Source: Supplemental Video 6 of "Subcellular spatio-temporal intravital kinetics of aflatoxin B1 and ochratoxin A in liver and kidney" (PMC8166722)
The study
The authors use two-photon microscopy in anaesthetised mice to follow two naturally blue-fluorescent mycotoxins, ochratoxin A and aflatoxin B1 (AFB1), through the compartments of the intact liver and kidney after intravenous injection.

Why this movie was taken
It is the kidney recording for AFB1, for comparison with ochratoxin A. The exposed left kidney of an mT/mG reporter mouse is filmed in a single panel. Red is td-Tomato, expressed in all cell membranes; blue is AFB1 auto-fluorescence, with some baseline tissue auto-fluorescence. Two successive bolus doses of AFB1 (1.5 mg/kg each) are given through a tail vein catheter; the time of the second is not stated in the text. The compartments measured are glomerular capillaries and the lumen and epithelial cells of proximal and distal tubules. The printed clock runs from 0.0 to 22.4 min. Scale bar 50 µm.

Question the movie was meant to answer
Does the blue signal change in the kidney after each AFB1 injection, and if so where, when and for how long?

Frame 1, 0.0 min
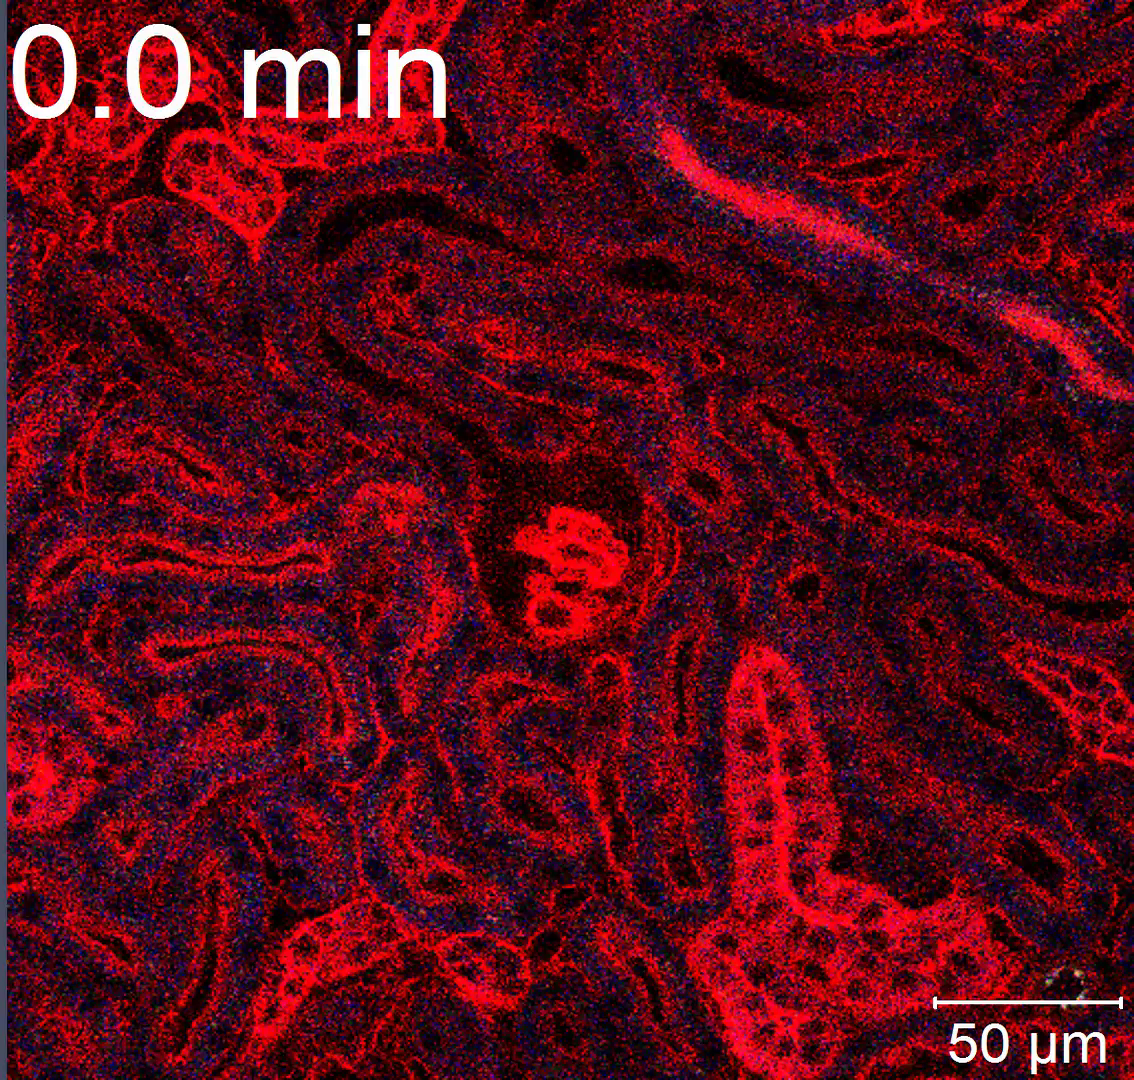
This is living kidney cortex, where blood is filtered and the filtrate is then reworked by epithelium. The glomerulus, a knot of capillaries whose membranes are rich in td-Tomato, hangs in the dark Bowman's space at the centre. Plasma water and small solutes normally cross its wall and flow into the proximal tubules, which make up most of the tissue. Their cells reabsorb filtrate through an apical brush border, seen as td-Tomato lining narrow, dark lumens, and exchange solutes with peritubular capillaries at their basal side. The strongly td-Tomato-positive tubules with dark, round nuclei, such as the branched one below and beside the glomerulus, are probably distal or connecting/collecting segments.

AFB1 is small and lipophilic, so it could reach tubule cells by filtration and apical entry, or directly from capillary blood across the basal membrane. The order in which capillaries, epithelium and lumens gain signal can help separate these routes.

For now the kidney appears to be at baseline. The weak blue-channel signal lies in proximal epithelium and probably reflects NAD(P)H and other natural fluorophores in these mitochondria-rich cells. Glomerular capillaries, Bowman's space and open lumens show no clear AFB1 signal, and the open lumens suggest that filtration is maintained.

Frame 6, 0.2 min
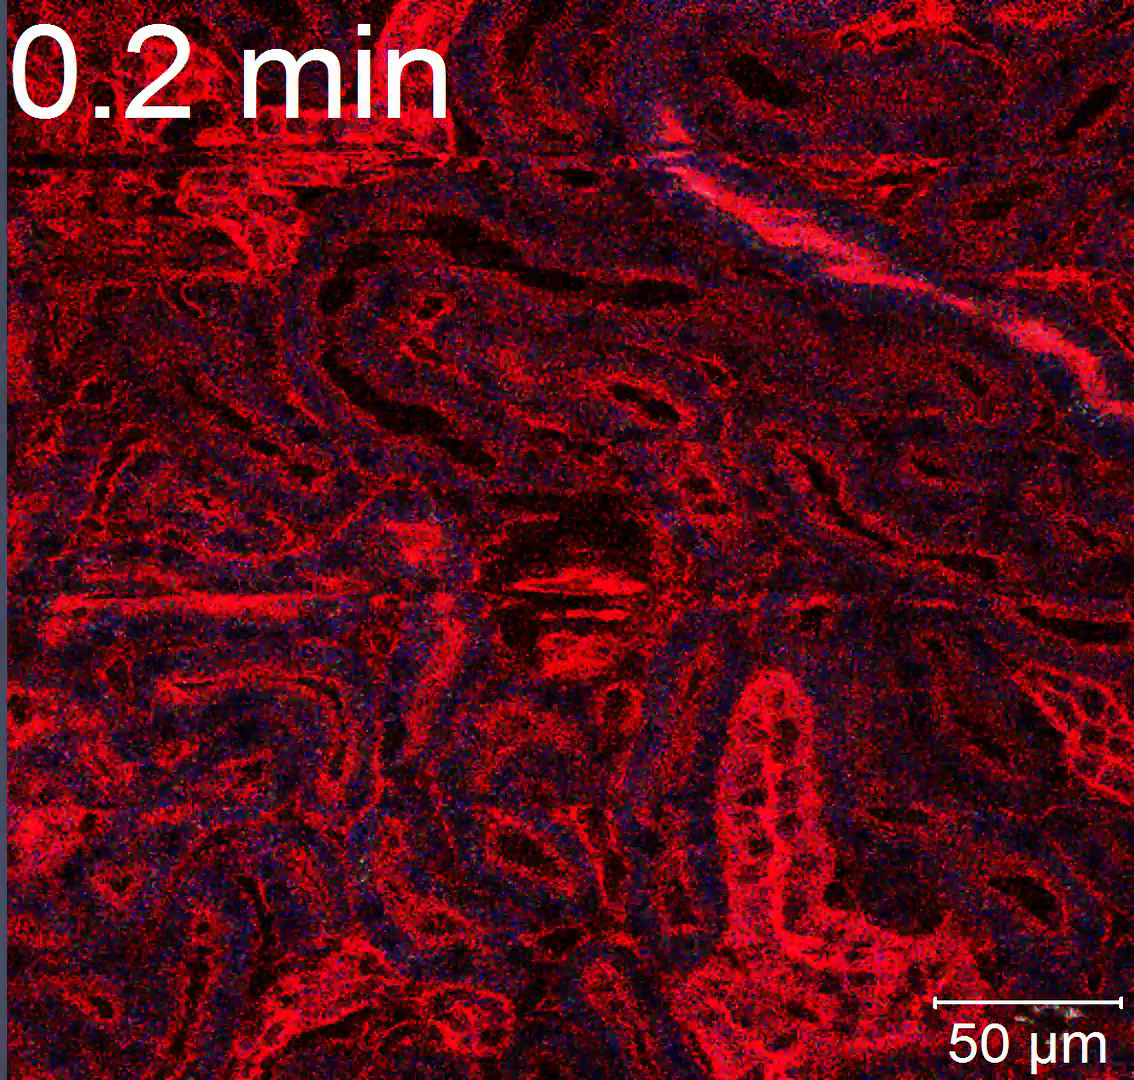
The kidney is still at its pre-AFB1 baseline, but the whole organ has moved in the last few seconds. Glomerulus, tubules and vessels were steady until about 0.1 min, then shifted together by several micrometres. The glomerular tuft is torn into horizontal streaks because the tissue moved while it was being scanned line by line, so this is not capillary collapse. Some tubule lumens have a new outline, probably because a slightly different depth is now in focus, and this should not be read as a change in filtrate flow. A deep breath, a gasp or handling of the catheter could cause such a jolt. It may accompany the injection, but the movie cannot show that yet.

AFB1 would be expected to reach glomerular capillaries within seconds of entering the circulation. Capillaries, Bowman's space and open lumens remain dark in the blue channel, and proximal epithelium keeps only its weak autofluorescence, so no detectable toxin has arrived.

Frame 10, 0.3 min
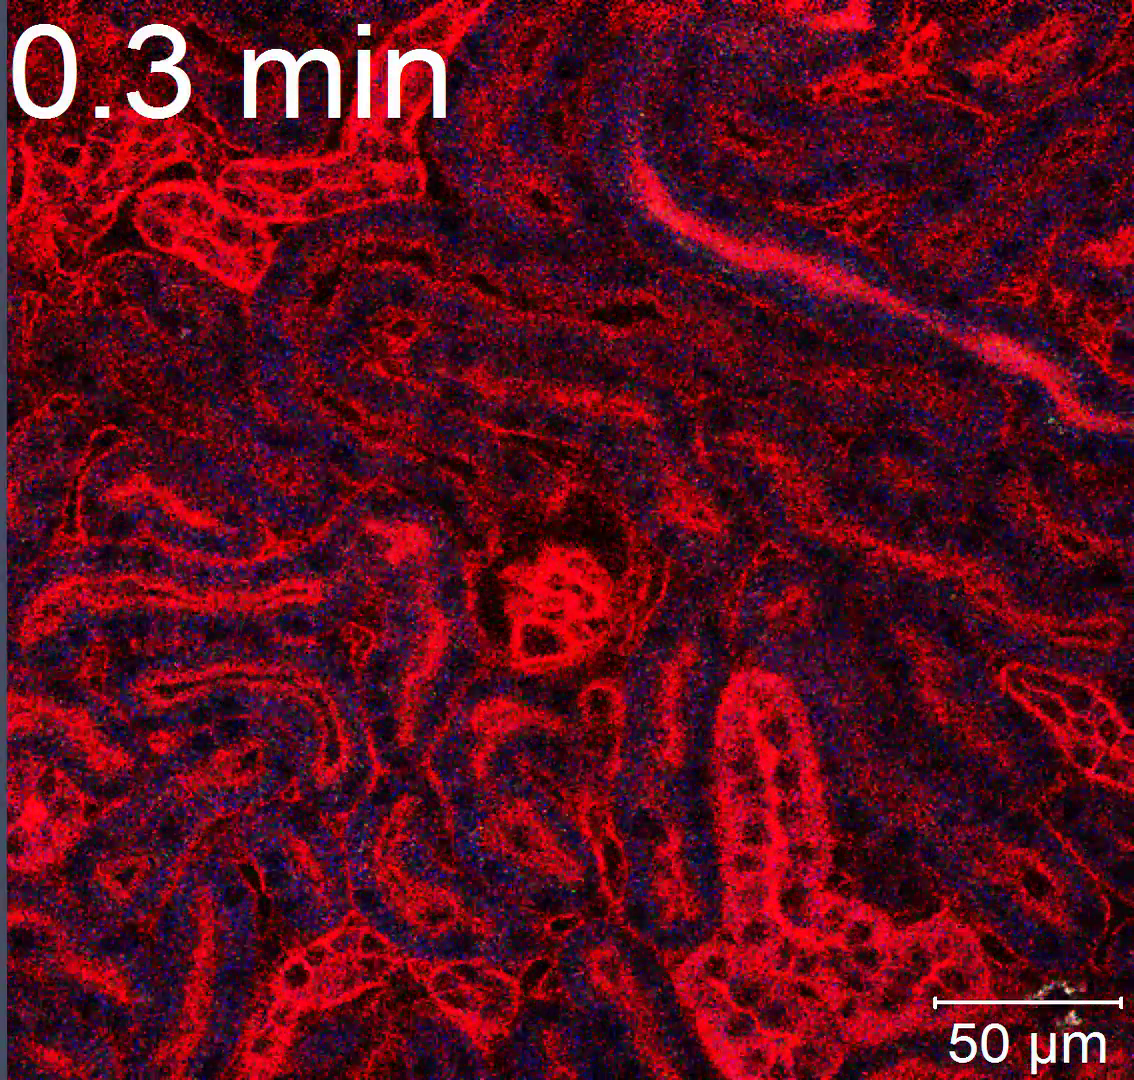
The proximal tubules are probably losing luminal fluid, because their open lumens narrow across the field within seconds. The organ has settled and the glomerular capillary loops are intact again, which confirms that the tuft had not collapsed. After this, the long curved tubule above the glomerulus goes from a wide, dark lumen to broken slits, and td-Tomato brush borders meet along the centre of many other tubules.

In other kidney studies, proximal lumens close within seconds when filtration falls, because the epithelium keeps reabsorbing the fluid already there. A brief drop in blood pressure or renal vasoconstriction around the jolt or an injection could cause this. The narrowing continues after the tissue steadies, so the earlier advice to ignore lumen shape may be too strict, although a remaining drift in depth could contribute.

At about 0.3 min the blue-channel signal in proximal epithelium starts to rise, by roughly a fifth across the field, while td-Tomato gains only about 5%. This could be the first AFB1 entering the cells, although closing lumens bring more epithelium into each area and would raise the signal a little. Bowman's space and the capillaries show no clear pulse.

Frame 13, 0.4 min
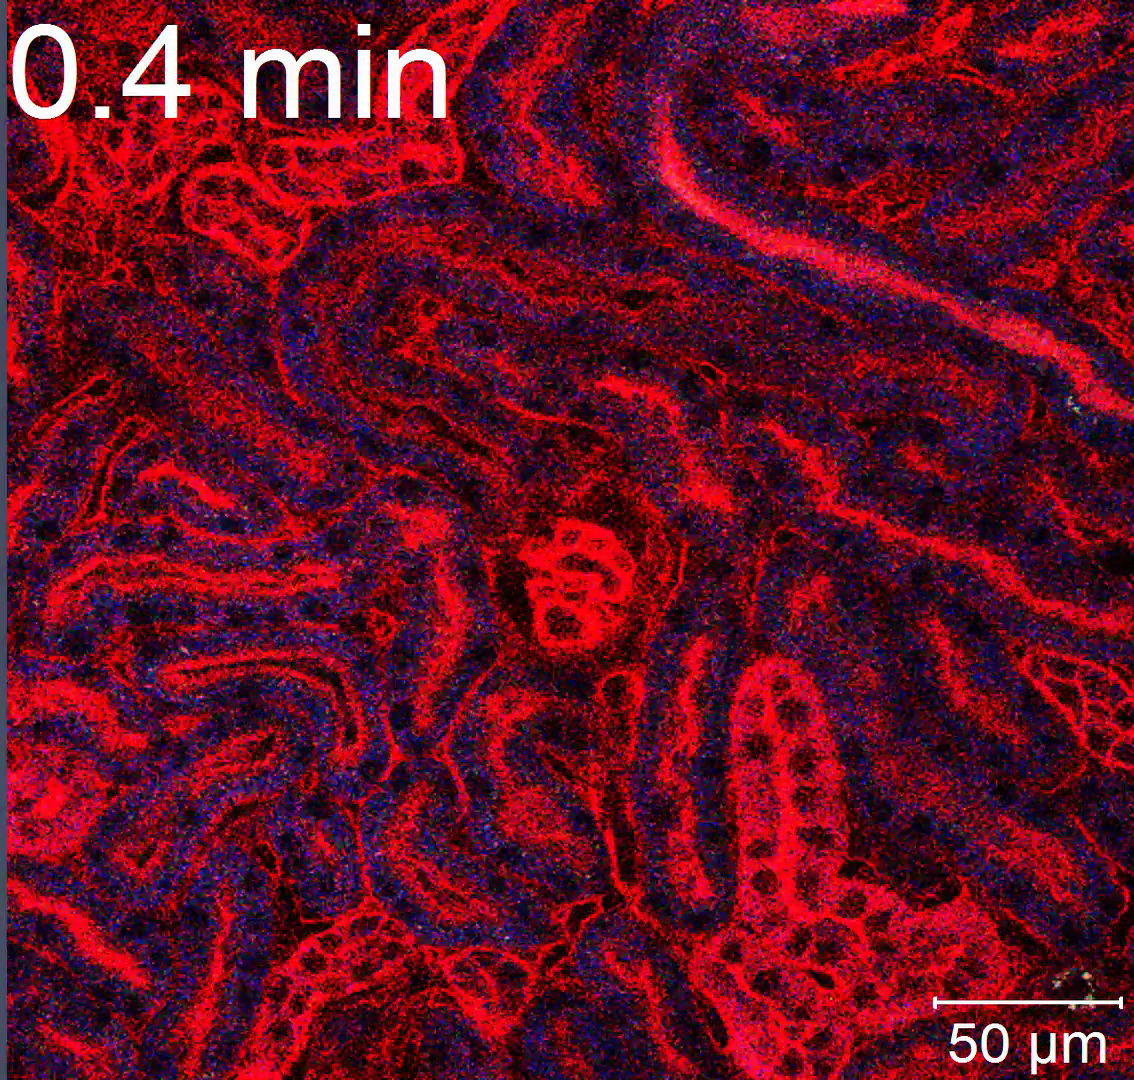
The proximal tubule cells now gain blue fluorescence quickly, so AFB1 has probably reached them. Between 0.3 and 0.4 min the signal in their cell bodies reaches about 1.6 times its starting level, and in the curved early tubule above the glomerulus it nearly doubles. The tissue slides again, but it returns close to the depth seen before the jolt, where td-Tomato in the tubules left of the glomerulus is within about 10% of its earlier level. Depth alone therefore cannot explain the gain. The long tubule at upper right, closed from the start, brightens too, so lumen closure is not the whole cause either.

The signal sits mainly in the cell bodies, in bands on the blood-facing side of each tubule, and the joined brush borders between them stay dimmer. Entry from peritubular capillaries would fit this. NAD(P)H is a real alternative: it lies in the same mitochondria-rich region and its fluorescence rises in kidney cortex deprived of oxygen (PMC11836542), which poor perfusion could mimic.

The remaining proximal lumens nearly disappear as brush borders meet, fitting continued reabsorption with reduced filtration. Glomerular loops keep dark interiors and Bowman's space shows no clear pulse. The td-Tomato-rich distal or collecting cells change little.

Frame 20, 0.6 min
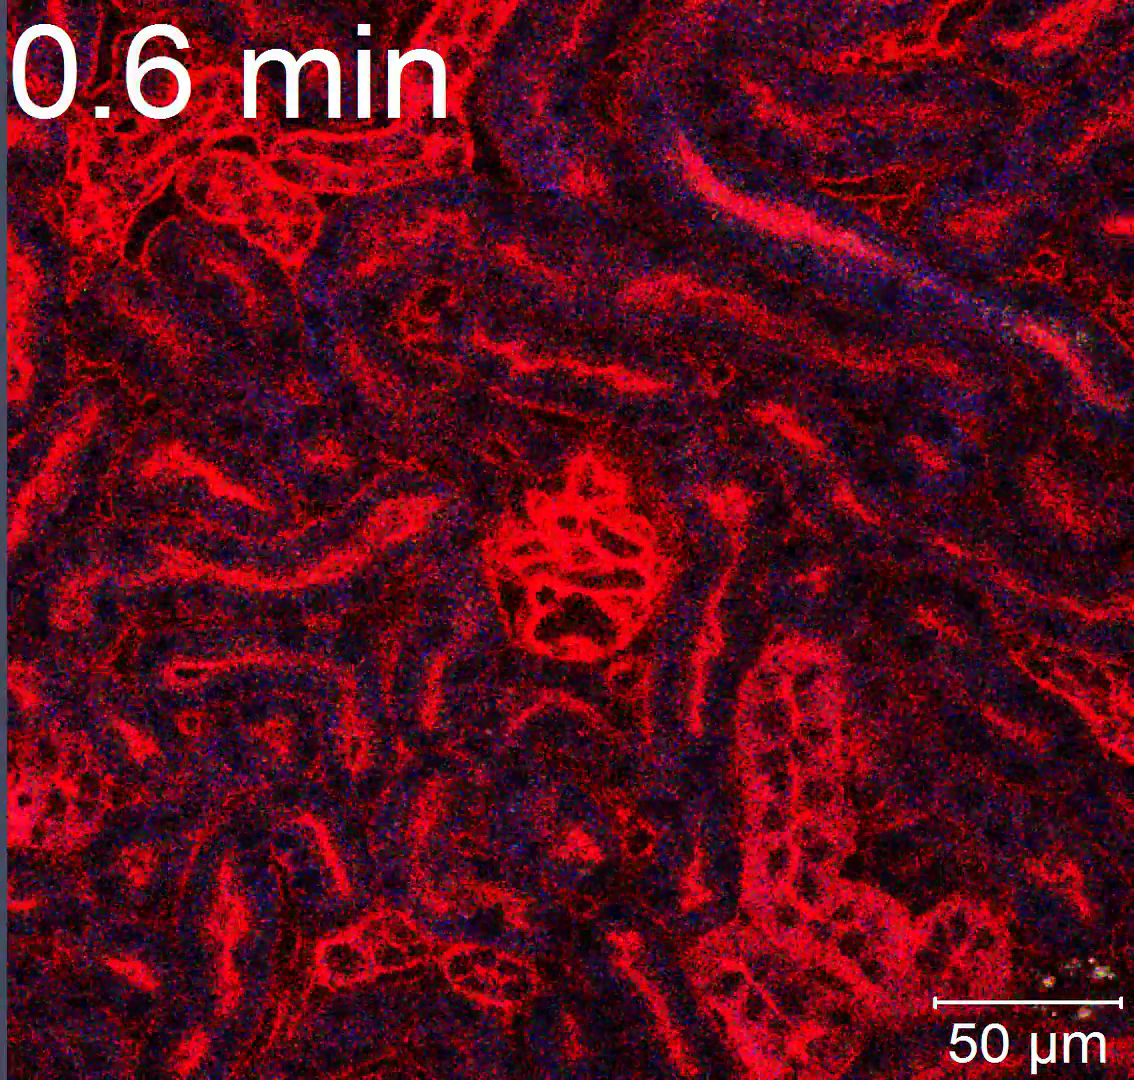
The proximal tubules remain largely closed, and this now looks like a real loss of luminal fluid. The kidney moves through several optical depths, probably with breathing or drift: the glomerulus shrinks to a small cap of its tuft at 0.5 min, returns, then broadens into a wide section with open capillary loops. At each depth, td-Tomato brush borders fill the tubule centres, so a focus shift alone cannot easily explain the closure. Low filtration with continued reabsorption remains the likely cause, though filtration is not measured here.

Blood vessels have not collapsed. The vessel beneath the glomerulus appears as a long, open channel at the shallower level before leaving the plane, and the glomerular loops are wide and dark inside. Bowman's space looks narrower probably because the section now crosses a broader part of the tuft.

The proximal cells stay loaded with blue-fluorescent material, probably AFB1. The tubules left of the glomerulus peak at about 0.4 min and the closed tubule at upper right at about 0.5 min, where its cell bodies reach about 1.6 times their starting signal. The signal then dips at 0.6 min as the plane changes, so that dip is probably optical and not loss of toxin; the curved early tubule is still about 50% above its starting level. Capillaries show no clear pulse.

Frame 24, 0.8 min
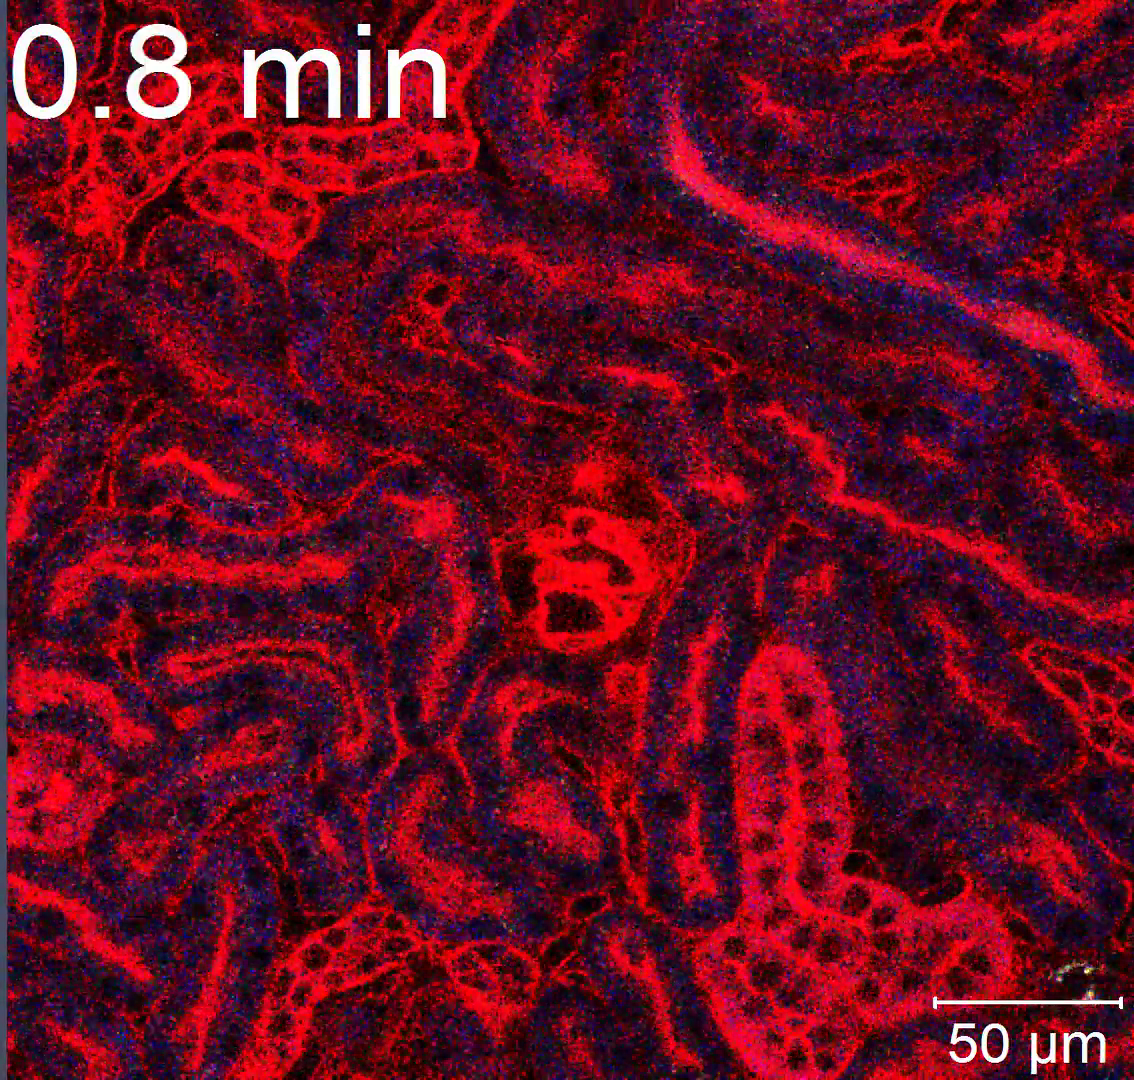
The proximal tubules remain closed, with td-Tomato brush borders still filling their centres, so filtrate flow has probably not recovered. The closure persists as the focal plane slides gradually back through the glomerulus. The tuft's section shrinks to a few loops and Bowman's space reappears as a dark crescent beside it, supporting the view that its narrowing at 0.6 min came from depth and not from a swelling tuft.

Blood pathways still look open: a wide glomerular loop keeps its dark interior, and slender dark channels, probably peritubular capillaries, appear between the tubules beneath the glomerulus. A pressure drop or arteriolar constriction could lower filtration without emptying these vessels, but blood flow cannot be judged here.

Blue-channel signal climbs again in proximal epithelium as the plane returns, to well above its level before the jolt, so the cells have kept most of what they gained at 0.4 min. The tubules right of the glomerulus, the weakest at the start, are now about 70% above it. The td-Tomato-rich distal or collecting cells also begin to gain, later than the proximal cells. Probable AFB1 uptake explains this better than focus, though accumulating NAD(P)H in poorly perfused cells could add to it.

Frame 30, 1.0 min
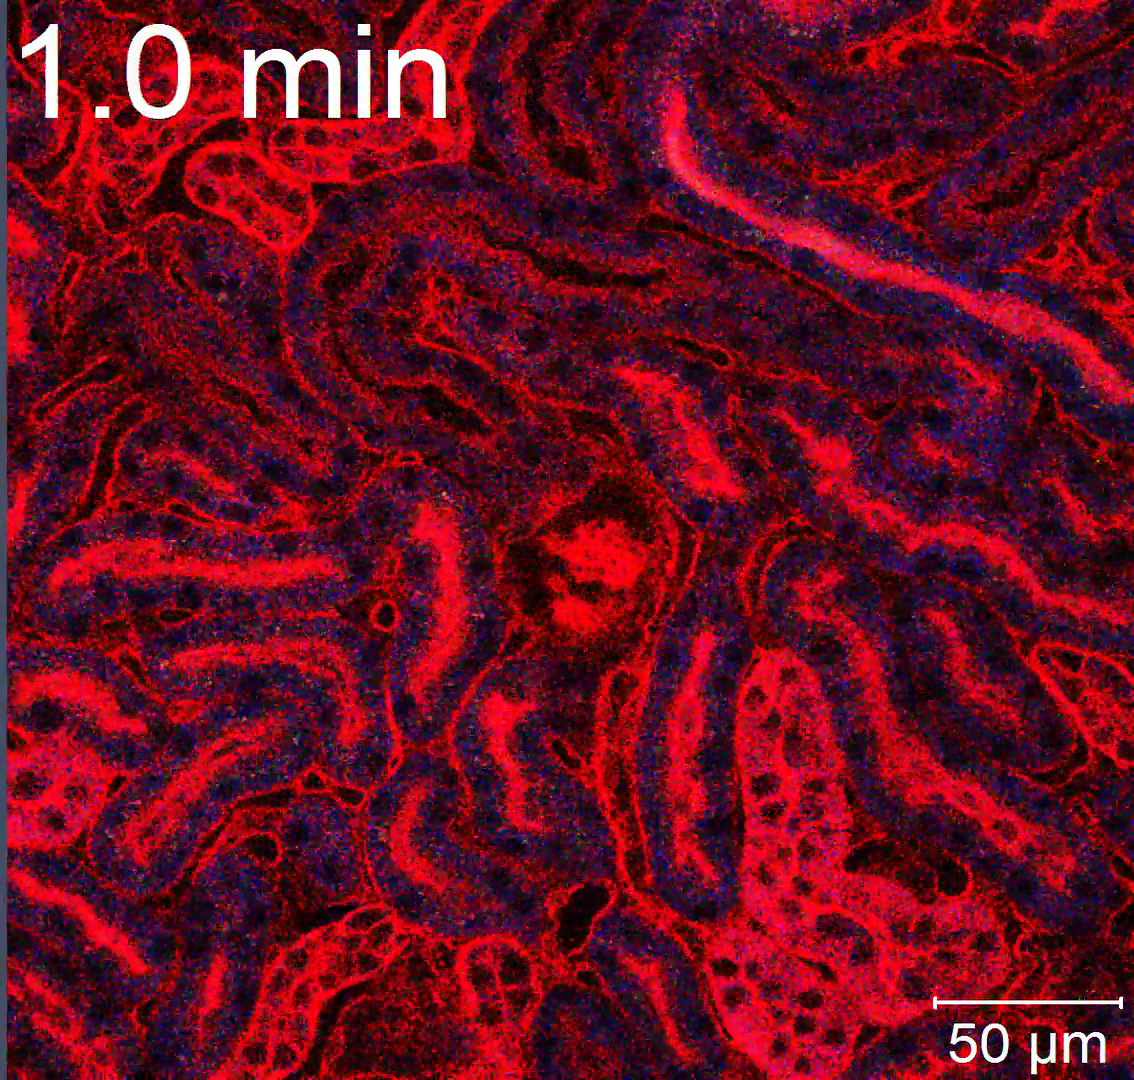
Some proximal tubules are probably regaining luminal fluid, which would mean filtration is starting to recover. Dark slits return between the brush borders of the curved tubule above the glomerulus and of several tubules beyond it. Most tubules beside and below the glomerulus stay closed, so any recovery is uneven, perhaps because nephrons or segments refill at different rates. Depth remains an alternative, because the tuft drops abruptly to a small cap at the same step; but the similar cap-like section at 0.5 min came with closed lumens, which favours some real reopening.

The epithelium's blue-channel signal reaches a second high at about 0.9 min and then begins to fall. At that point the proximal tubules right of the glomerulus have about twice their starting signal. The td-Tomato-rich distal or collecting cells peak here too, about 40% up and roughly half a minute after the first proximal peak, which would fit AFB1 reaching or entering them more slowly. The centre of the long, closed tubule at upper right also gains over its brush border, so some of the material may be reaching the luminal side. Peritubular vessels beside and below the glomerulus keep clear, dark interiors, so the signal belongs to the epithelium and not to blood.

